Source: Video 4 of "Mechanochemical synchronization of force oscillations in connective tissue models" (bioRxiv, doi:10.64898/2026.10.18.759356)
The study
The authors embed multicellular spheroids of mouse or primary human fibroblasts in 3D collagen gels, film them for about a day, and work out the forces the spheroids exert on the gel from how the gel deforms. They also test how the surrounding matrix, drugs and neighbouring spheroids affect these forces.

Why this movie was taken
It is part of the basic description of an untreated spheroid. The cells are primary human cancer-associated fibroblasts from a luminal B breast carcinoma (typically 4000 per spheroid) in 1.2 mg/ml collagen. It is a single brightfield view of the spheroid's equatorial plane, with no fluorescent marker. Beads 4 µm across in the collagen are tracked by particle image velocimetry. Arrows show the direction of matrix movement between consecutive time points, not the total since the start; the available text does not explain arrow colour or length scaling. Images are typically taken every 2 min in this study; the printed clock (read as h:min) runs from 0:00 to 23:08. Scale bar 200 µm.

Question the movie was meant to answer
In which direction does the matrix around the spheroid move from one time point to the next, and does this change over the day?

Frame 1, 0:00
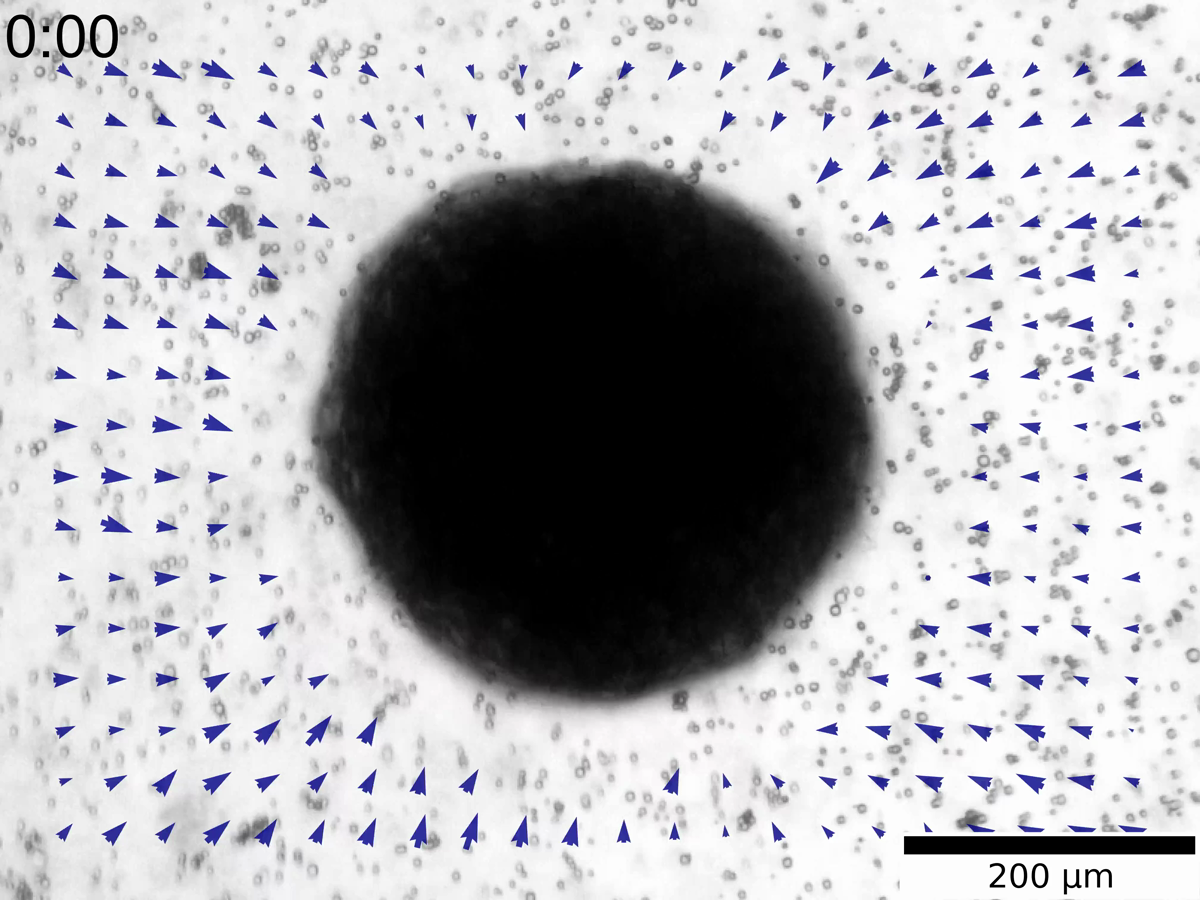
The cancer-associated fibroblasts are already drawing the collagen inward when the printed clock starts. On every side of the spheroid the matrix displacement arrows converge on it, out to the edge of the mapped area, with only a few near-zero vectors on one flank. Several thousand cells are packed into a compact ball about 380 µm across, dense enough to block the transmitted light. Its border is smooth and rounded, and no cells or long protrusions are seen in the gel, so this pull does not need visible invasion. Thin protrusions could still escape brightfield.

In other work, fibroblasts grip collagen fibres through integrins and pull by actomyosin contraction, often by extending protrusions and retracting them. Because the fibres form a connected network that stiffens under tension and buckles under compression, such pulling can travel many cell diameters. Surface cells are probably doing this here, although the movie labels neither adhesions nor myosin.

The beads report the gel's movement, and each arrow covers only one interval. Continued inward arrows would mean that contraction is still progressing; weak or disordered arrows could mean steady tension, and outward arrows would suggest relaxation or pushing. The arrows alone therefore do not measure accumulated force.

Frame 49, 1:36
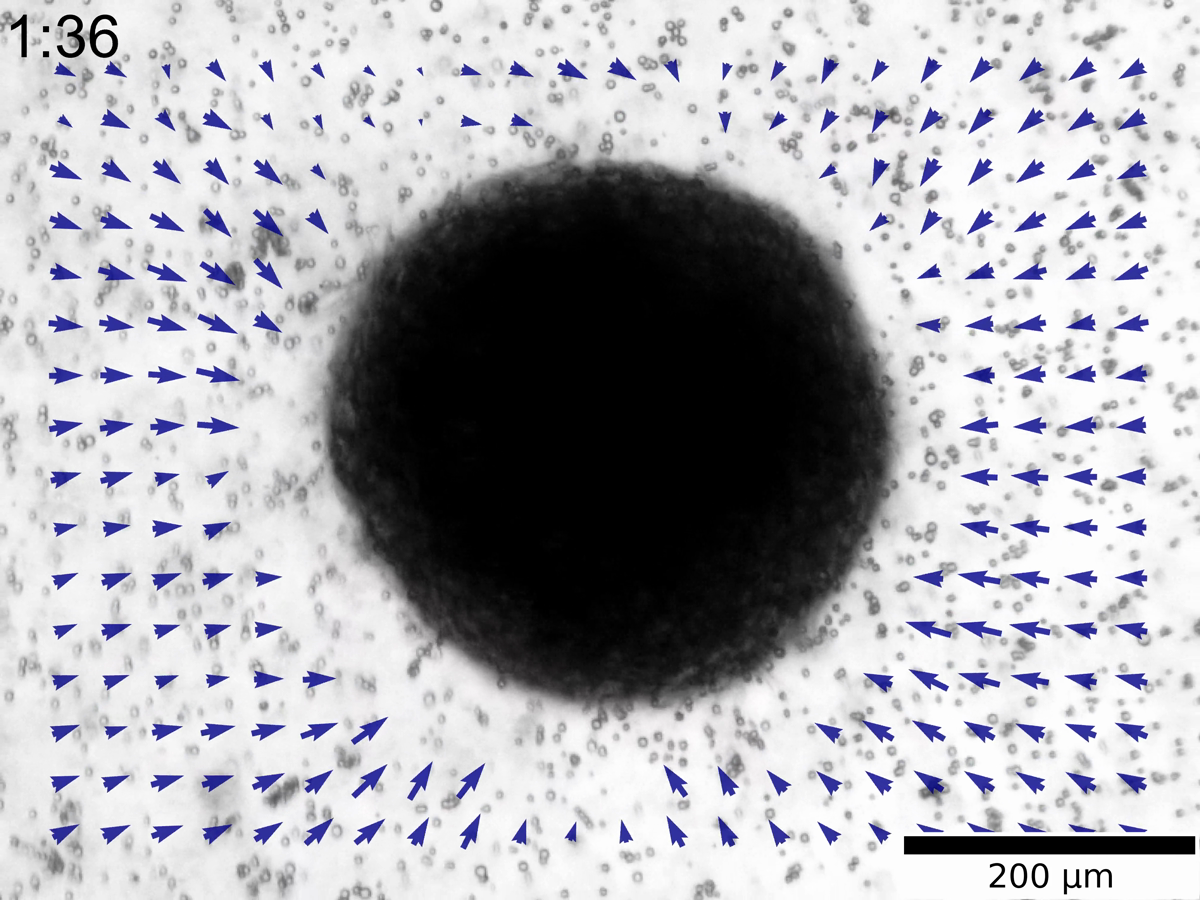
The fibroblasts are still drawing collagen inward at 1:36, and they have done so almost without a break. The gel stalls at 0:32, 0:40 and 0:48, when the arrows shrink almost to nothing and lose their radial order, but each stall lasts only minutes: strong convergence on every side returns between them (0:36, 0:44) and continues from 0:52. Because all sides stall together, thousands of cells might be pausing in step, though a small stage or focus shift could look similar. No outward recoil appears, so the cells probably hold their tension through each stall.

The matrix has gained a large net displacement: beads and bead clumps beside the spheroid now lie roughly 25 to 30 µm closer to it, about 18 µm of this in the first hour. The spheroid's diameter has grown by only a few micrometres, so the cells are probably reeling in collagen at the surface rather than shrinking the whole aggregate. Its rim looks more granular, perhaps as surface cells loosen or spread, but no clear invasion is visible. Weaker, sideways motion along one flank suggests locally uneven traction or gel anchorage.

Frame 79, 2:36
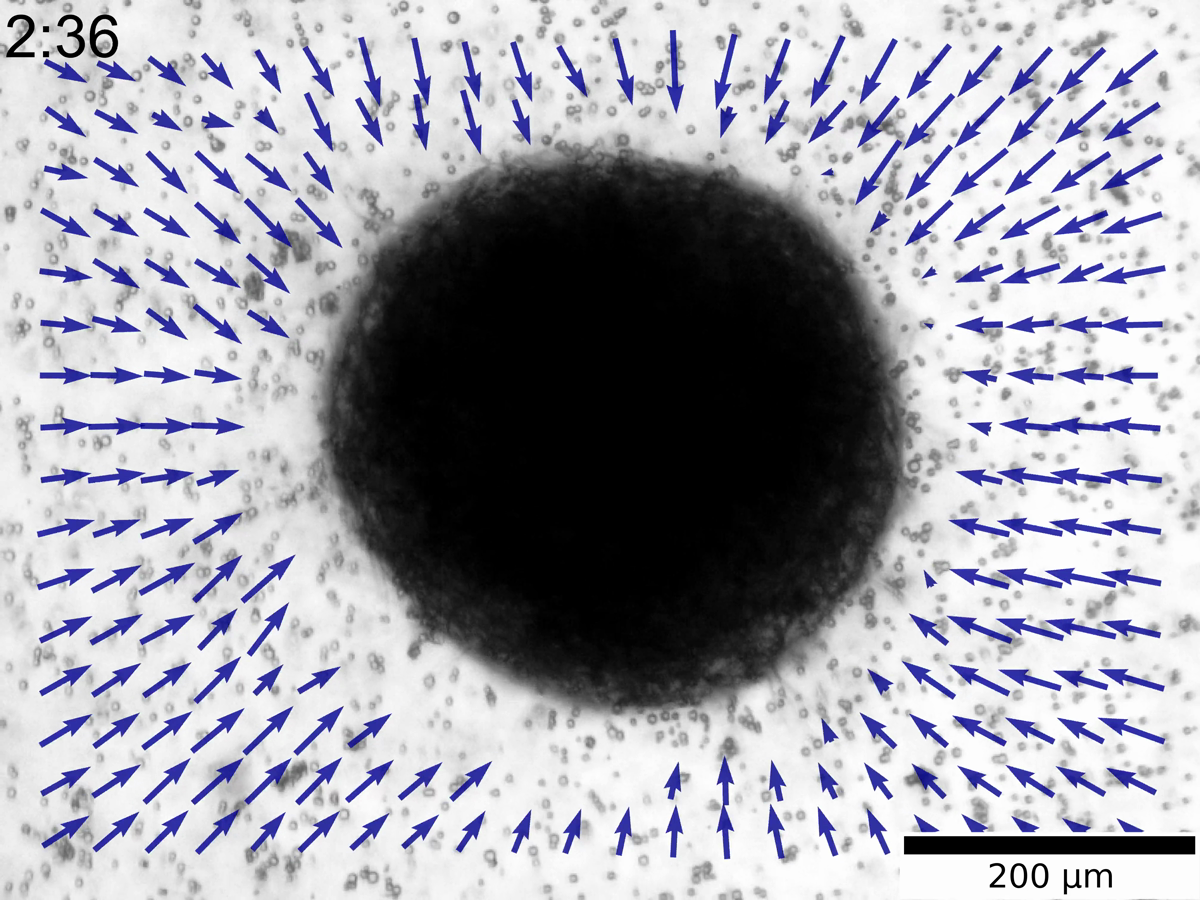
The fibroblasts relax together for the first time, then pull again. Convergence stayed steady to 2:04, became patchy by 2:08 and nearly vanished at 2:16. Collagen then moved outward on one flank at 2:28 and on every side at 2:32, by about 2 µm, before the strong convergence at 2:36. The large inward arrows now are therefore mainly a recovery from that release. Such a brief, gel-wide reversal fits a synchronised drop in contractility across the aggregate; in other work, luminal B breast cancer spheroids begin such twitches after about 2 h, each over within about 20 min (PMC7192581). The start on one flank could mean that relaxation spread from there within minutes, though this is a guess from one event.

The arrows shorten little toward the map's edge, so the fibre network carries both release and pull far. In strain-stiffened collagen, displacements are known to fall off slowly with distance (PMC7192581).

The cells give up little: bead clumps are roughly another 10 to 15 µm closer than at 1:36, while the aggregate is slightly wider, again favouring reeling-in at the surface. Faint radial streaks at the rim could be thin protrusions or aligned collagen. The few outward arrows beside the spheroid around 1:56 to 2:08 might reflect local pushing, or mistracking near the dark edge.

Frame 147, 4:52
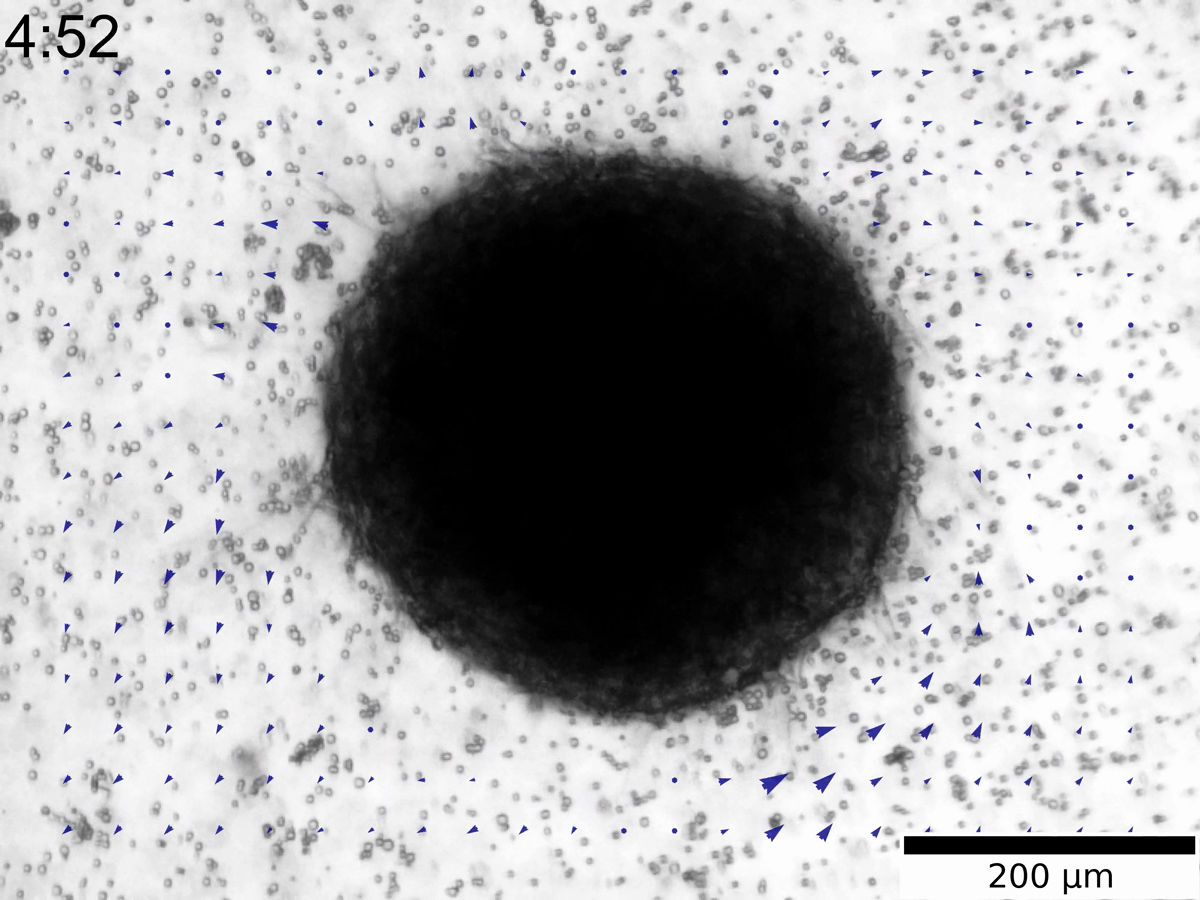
The aggregate repeats its brief releases while surface fibroblasts reach visibly into the collagen. Matrix moves outward on every side at 3:08, 3:28 and 4:40, by about 2 µm or less each time, and each step gives way to renewed pulling within minutes. Around 3:36 to 4:00 smaller, patchier reversals alternate with inward motion, so coordination is probably still incomplete and no regular rhythm has set in. At 4:52 the gel is almost still.

Because opposite flanks release and re-tighten together, independent protrusion cycles alone fit poorly. Some signal or mechanical feedback shared across the aggregate is more likely, possibly through the tensed collagen or between neighbouring cells; this movie cannot tell which.

Tapered, branching strands lengthen from several parts of the rim, clear by about 3:20, so at least some of the earlier faint streaks were probably protrusions. No cell has clearly detached. These protrusions probably grip and reel in fibres, though single retractions cannot be matched to the arrows.

Contraction still advances overall: bead clumps sit roughly 15–20 µm closer and beads crowd the rim, while the spheroid is slightly wider.

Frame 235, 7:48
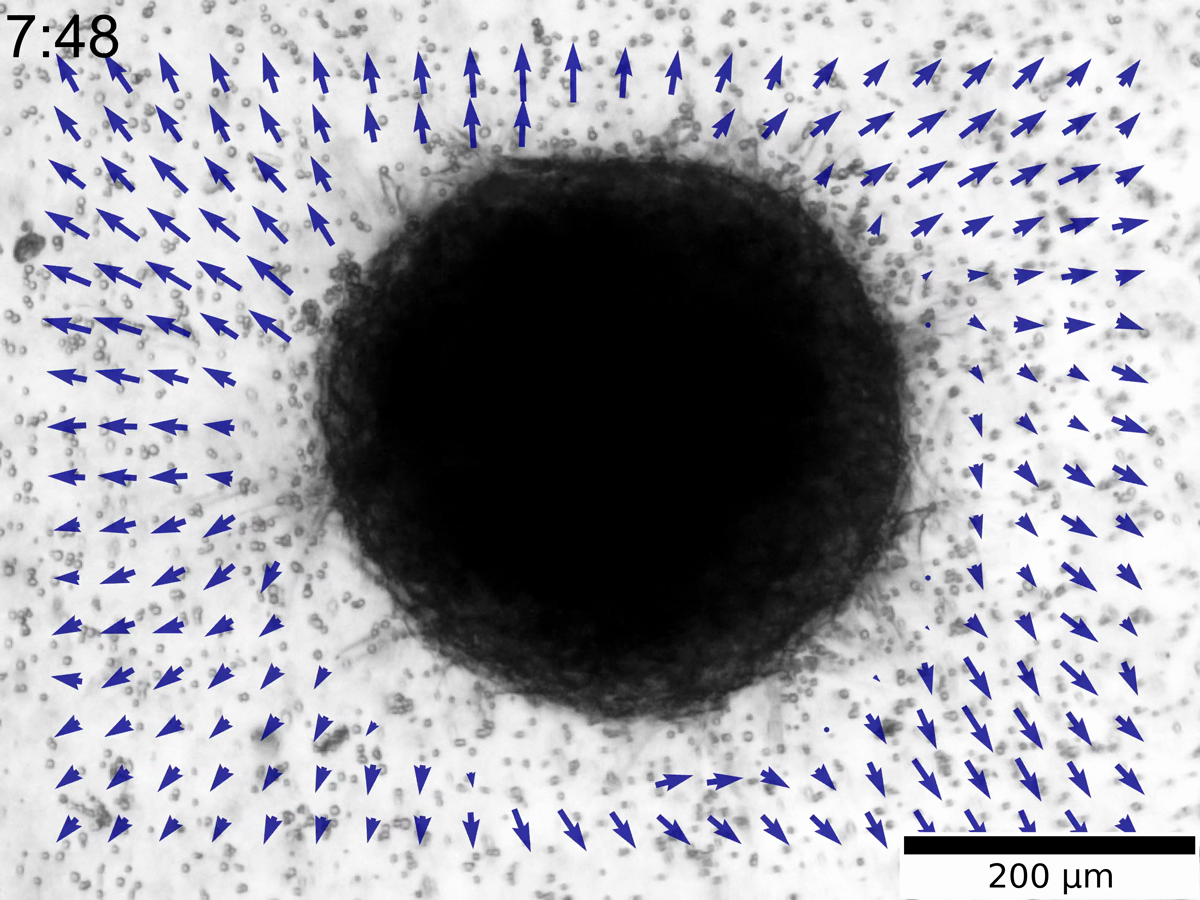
The fibroblasts now pulse repeatedly, and the outward motion at 7:48 is the latest of a series. The gel also stepped outward on every side around 5:04–5:08, 5:24–5:28, 6:08, 6:24–6:28, 6:44, 7:08 and 7:40, by about 1 to 3 µm each time and at irregular intervals of roughly 16 to 40 min. Each step takes only minutes, then the matrix is drawn back strongly (5:12, 6:32, 7:12) before motion fades.

This asymmetry fits a quick, partial relaxation of many contractile cells followed by slower re-contraction. The steps are larger than in the previous hours, so more cells may be joining in, or the stiffened network may pass the force on better. At 7:48 outward motion along one flank is weakest beside the rim, where crowded beads and protrusions impair tracking; over the interval the outward steps are nearly equal across the mapped collagen, as expected when tensed fibres carry force far. A uniform change in image scale would instead grow in proportion to distance.

The pulses do not erase the contraction: bead clumps finish roughly 15–20 µm closer than at 4:52, while the aggregate keeps or slightly increases its width. Its surface cells extend more and longer protrusions around much of the rim, and beads crowd there, probably as fibres are gathered and compacted. No cell has clearly detached.

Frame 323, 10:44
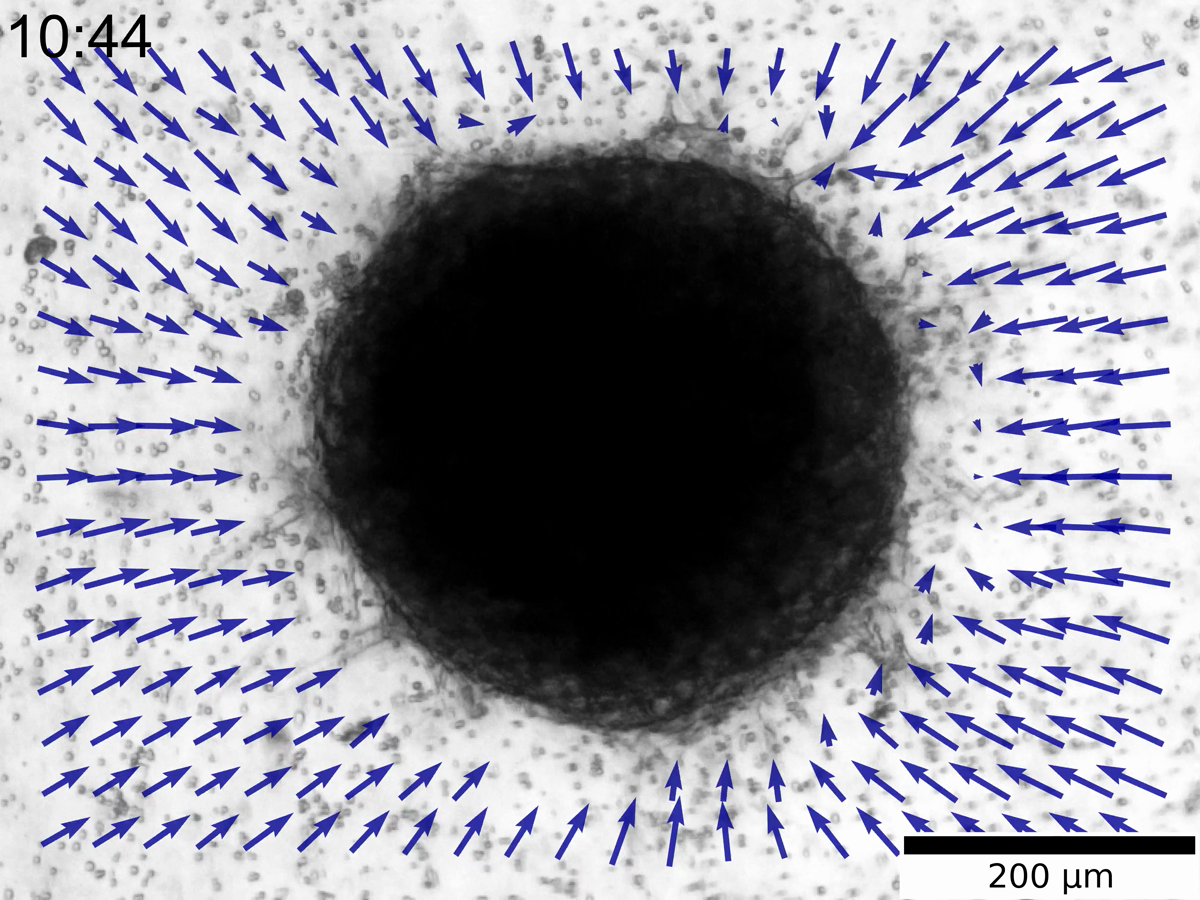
The fibroblasts keep pulsing about every 12 to 40 min while their net pull survives. The gel steps outward at 7:52, 8:04, 8:20, 8:48, 9:28, 10:08, 10:20 and 10:36–10:40, the larger steps measuring about 2.5 to 3.7 µm. The strong convergence at 10:44 directly follows the last of these, so it is mainly the aggregate re-tightening after a release rather than a long build-up of force. The near-still moments, such as 8:16, fall late in the cycle, when the re-contraction has run its course just before the next release.

Both phases reach the map's edge on every side, so the whole aggregate still relaxes and contracts almost as one. Inward motion on one flank nearly vanishes at the rim at 10:44. Matrix piling up against an aggregate that does not shrink could produce this, and beads are harder to track among protrusions.

The slow contraction goes on beneath the pulses: the mapped collagen ends roughly 9 µm closer than at 7:48. Surface fibroblasts now send out thicker, branched protrusions, and elongated cell bodies seem to bulge from the rim, probably starting invasion along gathered fibres. None has clearly detached, and the aggregate remains about as wide or slightly wider.

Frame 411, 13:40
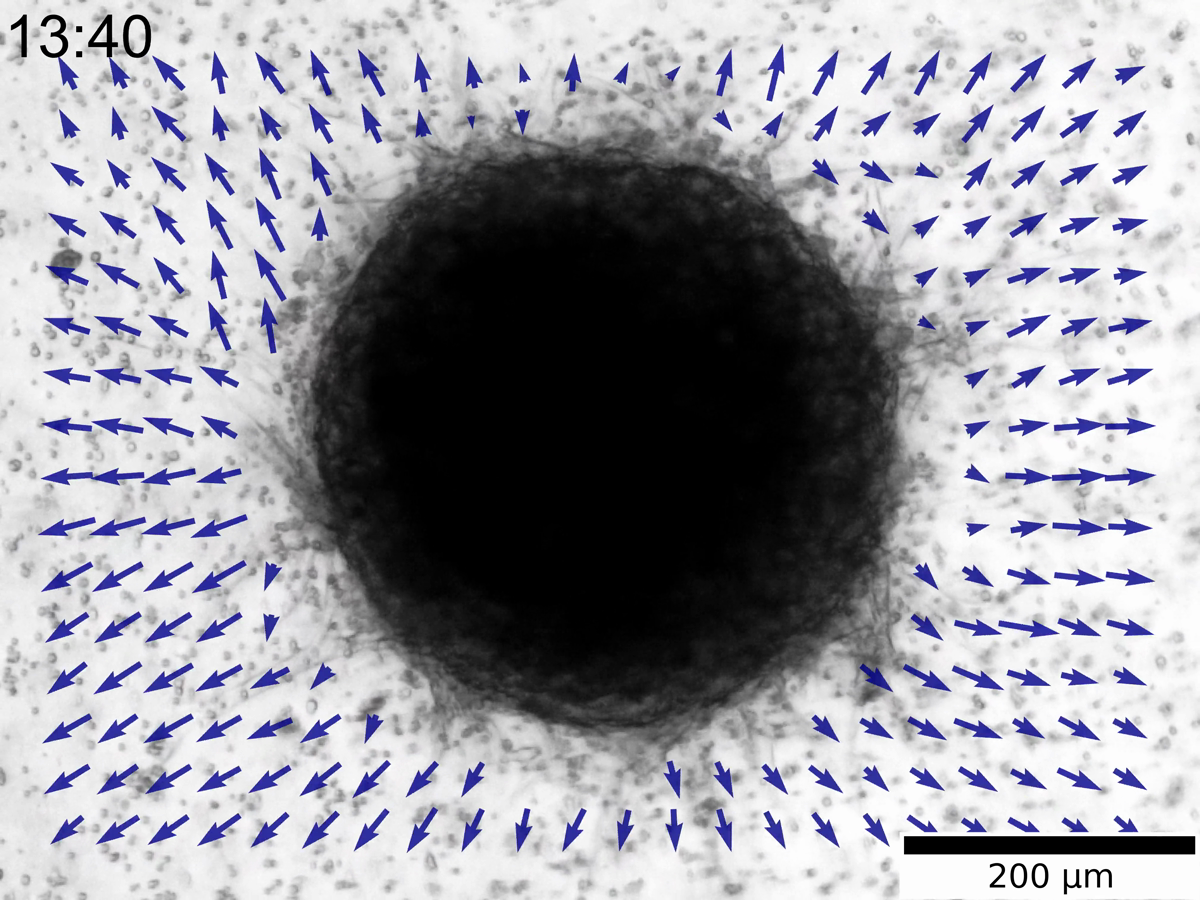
The fibroblasts add more net contraction while pulsing roughly every 20 min; the outward motion at 13:40 is one small pulse of many. The gel stepped outward around 11:04, 11:24, 11:40, 12:08, 12:24, 12:52, 13:08, 13:28 and again at 13:40. Strong steps of 3 to 4 µm (11:40, 12:08, 12:52, 13:28) are mixed with weak ones of 1 to 2 µm. A weak pulse soon after a strong one could mean that the cells, or the gel's tension, had not yet recovered.

Each release is followed by inward motion that is fastest in the first minutes and then fades toward stillness, as at 12:32–12:48. At 13:40 both flanks move outward, one of them right up to the rim and the other least at the rim, where protrusions crowd the beads. The protrusions show no matching collapse, so the cells probably loosen their pull without letting go of the fibres.

The mapped collagen still ends about 13 µm closer than at 10:44, while the aggregate keeps its width, so surface cells are probably still gathering matrix faster than it recoils.

Meanwhile, surface cells build denser fans of protrusions on several flanks, with tufts extending tens of micrometres into the collagen. They probably follow fibres drawn taut and radial by the cells' own pulling, as fibroblasts do elsewhere. None has clearly detached.

